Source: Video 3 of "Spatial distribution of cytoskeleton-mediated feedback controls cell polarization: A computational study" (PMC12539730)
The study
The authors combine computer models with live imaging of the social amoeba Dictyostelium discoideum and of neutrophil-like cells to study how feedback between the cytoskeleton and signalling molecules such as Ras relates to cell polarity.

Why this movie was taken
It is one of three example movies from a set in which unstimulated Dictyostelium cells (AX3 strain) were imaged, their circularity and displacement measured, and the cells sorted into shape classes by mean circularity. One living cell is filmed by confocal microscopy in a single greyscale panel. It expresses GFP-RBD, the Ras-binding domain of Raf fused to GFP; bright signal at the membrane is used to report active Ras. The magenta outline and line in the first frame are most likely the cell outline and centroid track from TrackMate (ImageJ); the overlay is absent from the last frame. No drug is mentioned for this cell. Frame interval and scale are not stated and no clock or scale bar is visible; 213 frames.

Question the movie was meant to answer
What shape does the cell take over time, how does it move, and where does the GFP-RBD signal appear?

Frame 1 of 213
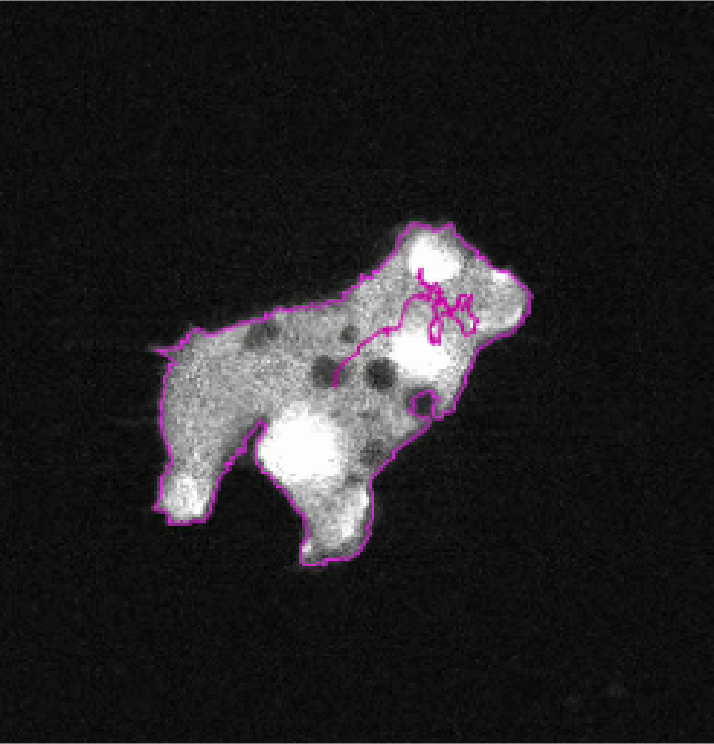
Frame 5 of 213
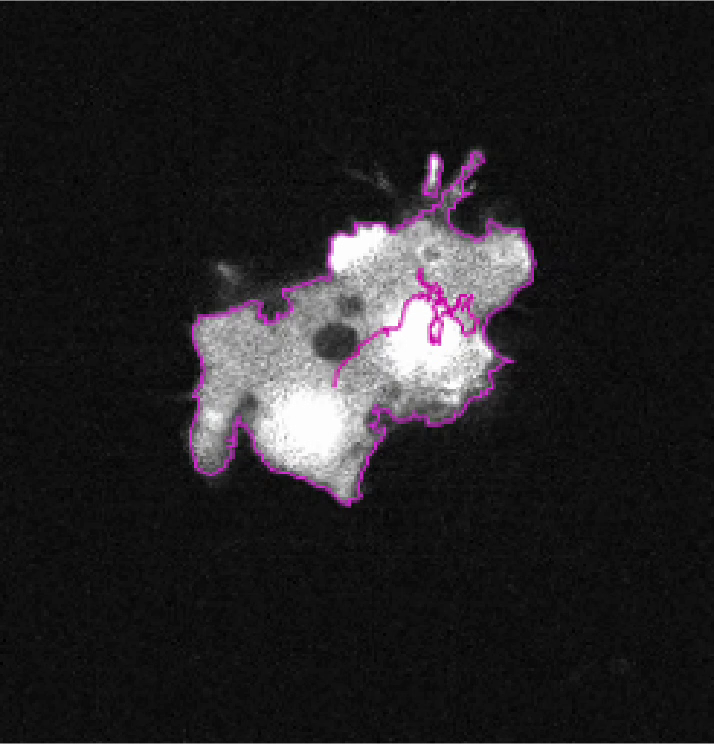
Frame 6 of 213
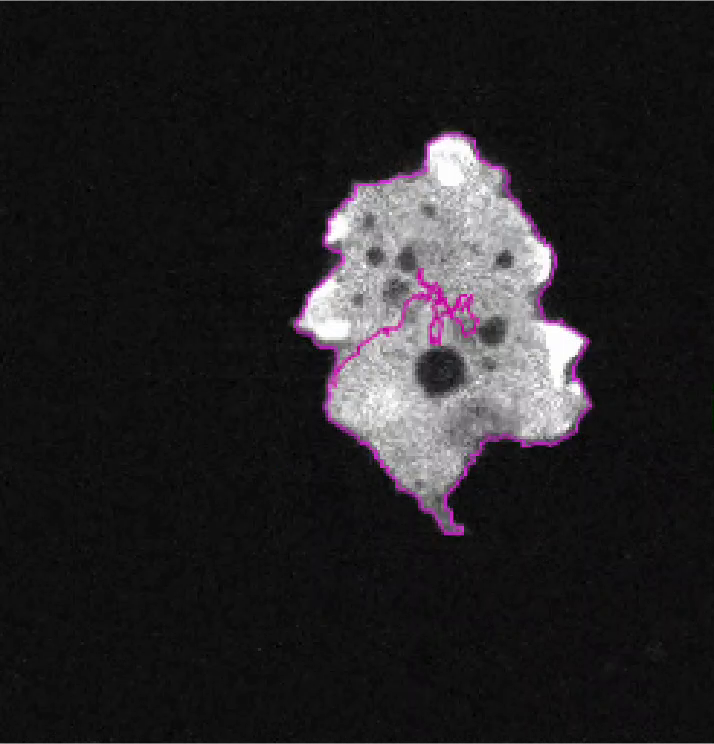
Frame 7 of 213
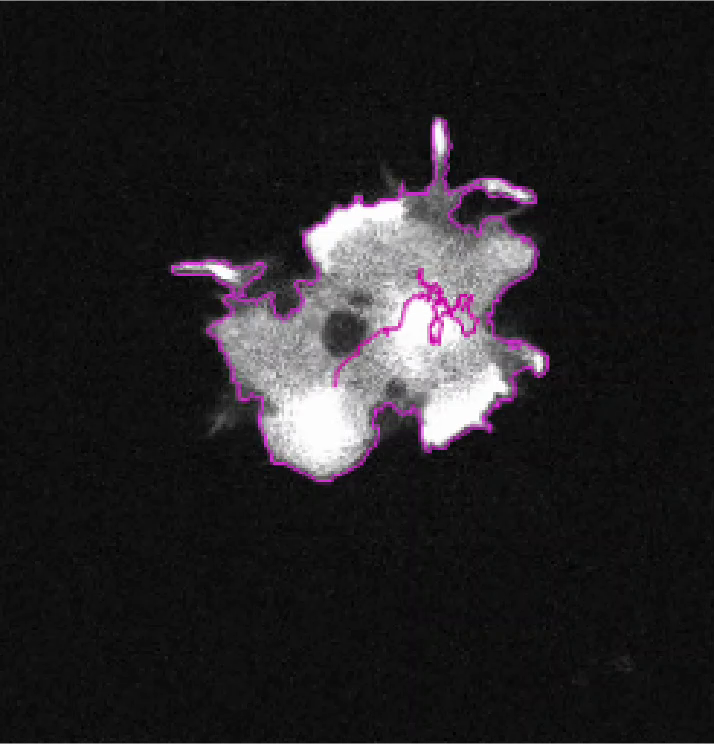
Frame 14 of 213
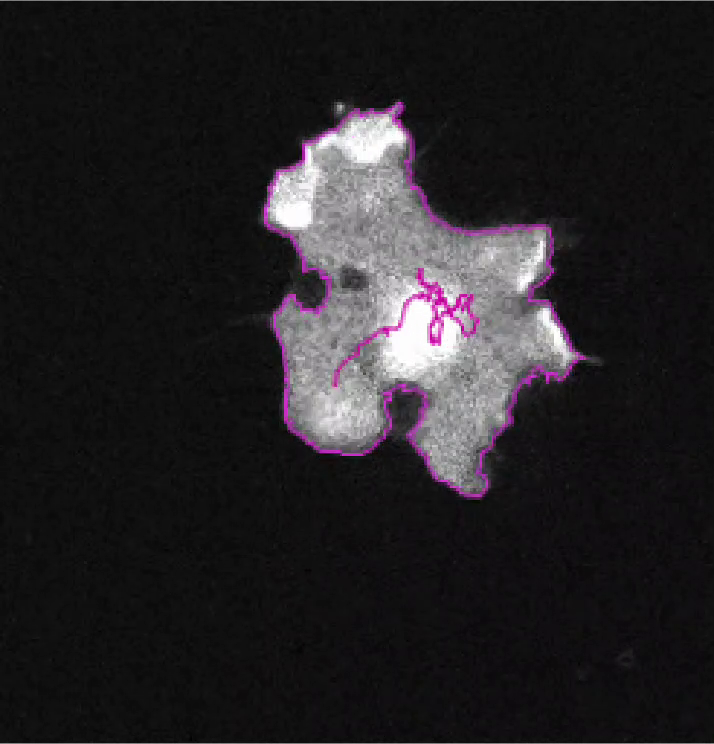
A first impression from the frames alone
Interior GFP-RBD domains appear fixed to the substrate while the cell crawls over them. Seen: the soft-edged mid-cell body keeps almost the same place in the field in frames 1, 5, 7, 13, 14 and 19, while the cell outline shifts past it by a sizeable part of a cell length, so the body passes from the front half to the middle. The body in the rounded lobe moves only slightly and fades as the trailing margin is withdrawn across its site. The notes inferred basal Ras patches from fading in place but did not compare lab-frame and cell-frame positions. Established: basal Ras/PI3K/actin patches occur in axenic Dictyostelium, and such activity often travels as waves. Inference: these may be pinned domains, held by adhesion, a substrate feature or arrested cup-like membrane, which would tie Ras to contact with the surface. This would be unlike a nucleus or a domain carried with the cytoplasm.

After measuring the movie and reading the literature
Two signal patches stayed put under moving cell
In one crawling amoeba, two large glowing patches that report an active growth signal stayed nearly still over the glass while the cell outline moved across them, but ordinary internal vacuoles were often just as still, so nothing here shows that the patches are anchored.

Two bodies in one cell support the observation; the cause is untested, because a single confocal plane cannot place the bodies on the lower membrane and no adhesion or actin marker is present.

An unstimulated Dictyostelium cell shows two saturated, soft-edged areas of the active-Ras reporter inside its outline. The image drifts, so I measured against a faint off-cell particle. The mid-cell body moved 5 pixels net over 22 frames while the centroid moved 107; its scatter was 7 pixels over the glass and 39 in the cell frame. It began near the leading margin and ended at mid-cell. The lobe body was less still, 23 pixels against 78, and most of that came as it shrank. Its light reached cytosol level before the margin uncovered its site. The overlaid track line could shift a centroid by at most 2.2 pixels. Frame 6 is out of order and was dropped.

The reading as pinned domains is only partly supported. The bodies do not follow the centroid. But internal vacuoles in the same cell were steadier over the glass than in the cell frame in 10 of 16 tracks, much like bright bodies in 11 of 18. Two vacuoles beside the mid-cell body moved 9 and 19 pixels while the cell moved 41 and 58. Two others did move, by 35 and 32 pixels, so the interior was not uniformly still. The simplest account is a middle region that is not translating while lobes are added and withdrawn around it.

The bodies may also be macropinocytic cups seen end-on. Two later bodies appear to end as vesicles with a lumen; neither early body did.

The finding does not generalise. Of seven bodies in the first cell with a centroid shift of at least 40 pixels, three moved less than half as far, one of them weakly, and four moved as far or farther. In the second cell it was 1 of 23, and in S2 2 of 10, without drift correction; S1 was spoiled by its overlay.

The paper displays the bright areas in Fig 3C but the passages read do not discuss them; S1 Fig was not available. The nearest opened paper reports protrusions that stay fixed to the surface as the cell moves past. Ras/PIP3 patches in cups and basal waves, stalled cup domains and stationary ventral RasGAP dots are also in print. What is left is a small new case: two interior Ras-reporter bodies followed in the substrate frame.

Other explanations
(1) Macropinocytic cups seen end-on: for, 2 later bodies in this cell (frames 34-44) come from bright margin and appear to end as a bright-rimmed lumen or folded vesicle at the same place; against, 0 of 2 early bodies shows a lumen when it fades. It overlaps the best reading if the cups are basal and stalled. About 0.28. (2) Special pinning by adhesion or a glass feature: for, A moved 5 px while one vacuole moved 35 (frames 1-13); against, two other vacuoles were nearly as still (9 px with cell 41, frames 16-27; 19 px with cell 58, frames 17-35), vacuoles overall favour the substrate frame as often as bodies, and of 7 bodies in the first cell with centroid shift >=40 px, 4 moved as far as the centroid or farther. About 0.08. (3) Nucleus or other organelle: two bodies that vanish within a few frames; <0.03. (4) Stage drift: present, but correction keeps the finding. (5) Overlay bias: <=2.2 px.

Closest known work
Nearest opened: PMC3305346 (passages). Same: Dictyostelium protrusions and contact-region peaks stay fixed to the surface as the cell moves past. Differs: edge shape, not an interior Ras patch. Left as new: only a substrate-frame track of 2 RBD bodies in 1 cell. Others: PMC5154761 (passages): Ras/PIP3 patches organise cups and basal waves; no substrate-frame test in the passages read. PMC7616836 (passages): cup domains expand then stall; stalling of growth, not fixity to glass. PMC11720917 (passages): a RasGAP in stationary ventral dots seen up to the rear edge; dots rather than micron-wide Ras-GTP areas, and RasG itself described as evenly spread. PMC3127810 (one passage): Ras-GTP patches in chemotaxis; nothing on fixity found in it. PMC2851664 (abstract only): travelling basal actin waves.

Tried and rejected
Drift as cause: rejected. Overlay bias: rejected. Out-of-order frames: found and dropped. Special pinning judged by vacuoles: not supported, 10 of 16 vacuoles and 11 of 18 bodies steadier in the substrate frame. Generality: first cell, of 7 bodies with centroid shift >=40 px, 3 moved less than half as far as the centroid (A, B and a weak third, 16 vs 48 px with scatter 11.5 vs 14.1) and 4 did not (71 vs 53, 56 vs 51, 61 vs 57, 85 vs 42; some are edge patches or may be linking errors); later cell 1 of 23; S2 2 of 10. The tracker can see movement (front patch, 71 px).

